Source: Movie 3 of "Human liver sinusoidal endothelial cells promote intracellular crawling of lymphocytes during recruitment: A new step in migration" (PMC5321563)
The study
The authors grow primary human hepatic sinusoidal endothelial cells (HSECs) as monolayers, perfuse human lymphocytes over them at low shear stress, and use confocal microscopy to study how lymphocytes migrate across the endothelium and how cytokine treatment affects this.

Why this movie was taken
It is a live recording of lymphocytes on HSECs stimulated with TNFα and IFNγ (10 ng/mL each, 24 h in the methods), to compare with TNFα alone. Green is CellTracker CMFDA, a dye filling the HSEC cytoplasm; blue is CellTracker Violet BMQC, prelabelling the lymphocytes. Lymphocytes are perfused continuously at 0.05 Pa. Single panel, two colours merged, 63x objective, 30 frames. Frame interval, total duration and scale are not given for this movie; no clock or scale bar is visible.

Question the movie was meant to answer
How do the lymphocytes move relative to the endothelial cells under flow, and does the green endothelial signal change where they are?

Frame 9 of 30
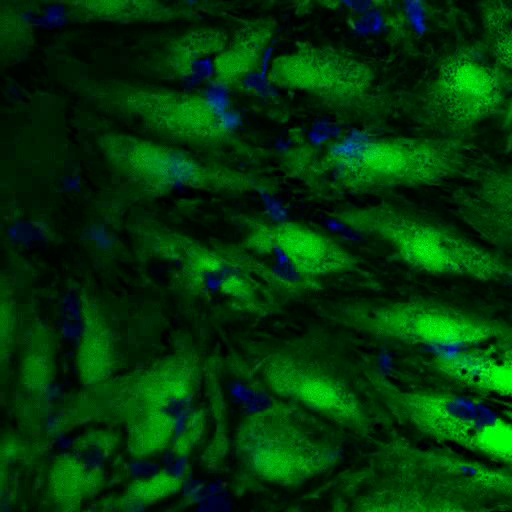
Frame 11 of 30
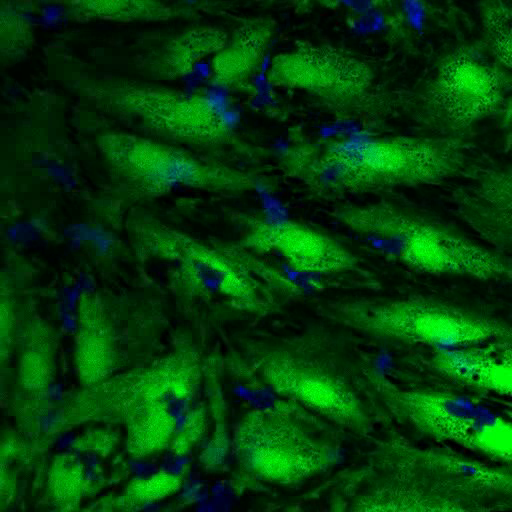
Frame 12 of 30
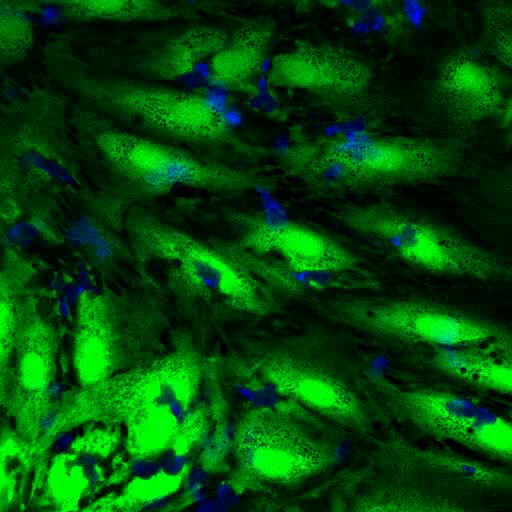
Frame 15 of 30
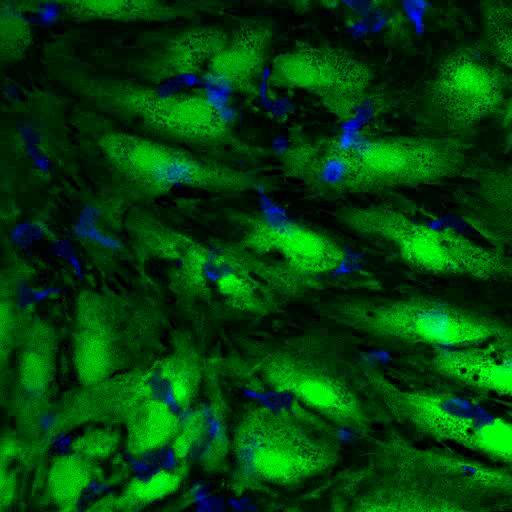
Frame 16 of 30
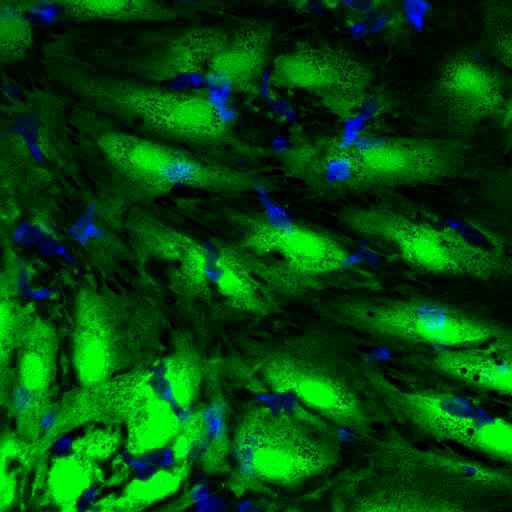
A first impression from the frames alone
One lymphocyte crosses directly over a nuclear region without displacing CMFDA. Lymphocytes in CMFDA-poor pockets skirt nuclei. In contrast, one lymphocyte comes from the direction of the vacuolated right-edge cell, appears at the lower flank of this nucleus (9-12), overlaps the nuclear region fully (13-16), and moves to its upper side (19-28), with CMFDA still bright under the overlap. The same focal plane thus contains two behaviours: detouring with dye exclusion, and crossing without it. Inference: a lymphocyte on the apical surface could cross a nucleus freely, whereas one confined inside or beneath the cell would be deflected. This gives an internal control for nuclear steering, although the notes point out that lymphocytes beneath a monolayer can also skirt nuclei.

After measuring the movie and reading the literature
One lymphocyte passes over a liver endothelial nucleus
One immune cell slides across a liver-vessel cell's nucleus without pushing its dye aside, but this happened at only 1 of 17 nuclei, its depth was not measured, and another immune cell that largely spares the dye goes along a nucleus's edge, so the crossing does not show that depth decides which cells detour.

The depth of this lymphocyte, on which the interpretation depends, cannot be tested: the movie is one plane, and a focus-step proxy gave no depth order. What is seen is narrower. In Movie 3, at 1 of 17 outlined nuclei, one lymphocyte comes from the vacuolated right-edge cell (frames 3-8), spans the gap (9-11), covers over 80% of the nuclear core (13-14) and stalls on the upper edge until the end. Green under it stays at 0.96-1.07 of its value without it; a displacing lymphocyte in the same movie reads 0.26-0.38. The nucleus does not shift sideways, and frame 12 is unsaturated.

The likely reading is a lymphocyte outside the cytoplasm, more probably on top than beneath. The authors say lymphocytes crawl above, below and inside. That is inference for this cell.

The proposed internal control for nuclear steering does not hold. A lymphocyte that largely spares the dye runs along the upper flank of another nucleus in frames 17-24 and leaves at the right. Its ratio begins at 0.78, so partial embedding is not excluded, and its identity with the cell that overlapped that nucleus by 43% at frame 12 is likely but unproven because neighbours touch. The class comparison also rests on one cell: displacing signal is three times scarcer over nuclei than around them and non-displacing signal is equal, but about two thirds of the latter comes from this nucleus, the bootstrap intervals overlap, and leaving it out makes the classes alike. A nucleus also cannot lose dye without moving, which biases the displacing class. Exclusion itself is graded, not two clean classes.

In the independent movie with TNF alone I verified no complete crossing. At 3 of 3 nuclei viewed, chosen for high overlap, lymphocytes overlap part of a nucleus with dye largely intact; one backs off a nuclear end and one goes round a tip. An apparent 84% coverage was two merged lymphocytes.

The paper prints the event without comment in Fig 6C and 6D. Supp Fig 5 shows lymphocytes beside endothelial nuclei in z-sections of other samples, and Fig 4A marks intracellular ones, but nothing viewed tests crossing against detouring. PMC4800500, opened, did: most T cells on control endothelium avoided nuclei, and crossing rose when lamin A/C was reduced. That speaks against free apical crossing as a rule. What remains new is one uncommented crossing in HSEC.

Verdict: observation confirmed for one lymphocyte; interpretation not supported; low interest.

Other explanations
1. Beneath the cell (about 25%). For: dye would stay intact; captions mention crawling below. Against: no lateral nuclear shift, but a rise in z would be invisible; in PMC4800500 most T cells under control endothelium went round nuclei.

2. Intracellular (about 3%). Against: ratio 0.96-1.07 versus 0.26-0.38 for a displacing cell.

3. Saturation, focus or channel bleed (about 2%). Against: frame 12 unsaturated; core blue rises from 7 to 69 and falls with the track while green stays similar.

4. Depth-dependent nuclear steering, as proposed (about 8% as shown here). For: displacing signal occupies 0.82% of nuclei against 2.55% of the perinuclear ring, ratio 0.32 (95% bootstrap 0.15-0.55), while non-displacing signal is 2.72% against 2.75%, ratio 0.98 (0.39-1.52); and fixed images show intracellular lymphocytes beside endothelial nuclei (Fig 2A, Supp Fig 5C). Against: the two intervals overlap; 8591 of about 12,775 non-displacing nuclear pixel-frames come from this one nucleus, and without it that occupancy falls to 0.96%; the displacing class is biased because a nucleus cannot empty of dye without moving.

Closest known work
PMC4800500 (opened): T cells on and under TNF-activated bEnd.3 endothelium under flow. Most T cells ON control endothelium avoided crossing nuclei, lamin A/C knockdown raised crossing, and T cells UNDER control endothelium went round nuclei. Same: nuclear encounters under flow. Different: HSEC, IFN-gamma, intracellular lymphocytes, CMFDA readout. It contradicts free apical crossing as the rule but allows some crossings. Left as new: only that one lymphocyte crossed one HSEC nucleus with intact dye.

PMC5321563 (source, opened): dye displaced by intracellular lymphocytes, undisturbed under TNF alone; the event itself is visible in Fig 6C.

PMC8167051, PMC5810271 (abstract openings only): focal adhesions, not nuclei.

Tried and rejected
Correction to my first draft: I cited 84% core coverage at frame 39 of Movie 1 as one lymphocyte crossing. Per-blob measurement shows two merged lymphocytes, one parked on the left of the nucleus (about 26-32% before and after); the moving one only clips the upper right. 

Identity limit: at nucleus F, several lymphocytes touch in frames 9-16. Core overlap peaks at 43% in frame 12 (ratio 0.92) and falls to 6% by frame 15, but I cannot prove that the cell that withdrew is the one tracked along the flank from frame 17. Its ratio of 0.78 at frame 17 is intermediate, so partial embedding is not excluded.

Against a clean two-class split: one lymphocyte at the vacuolated cell reads 0.39-0.79, and blob-frame ratios form a spread from 0.1 to 1.5.

Depth from focus steps: both classes brightened alike at frames 11-12 (1.38, 1.36), inconsistent elsewhere; no depth order.

Automatic nuclear outlines failed in the main movie, so ellipses were hand-placed. 

Movie 1 limits: ratios drift upward late (to 1.43), one nucleus reads 0.43-0.58 under a lymphocyte, and displacing blob-frames are 5.8% against 37% in Movie 3, so its class occupancy was not used.

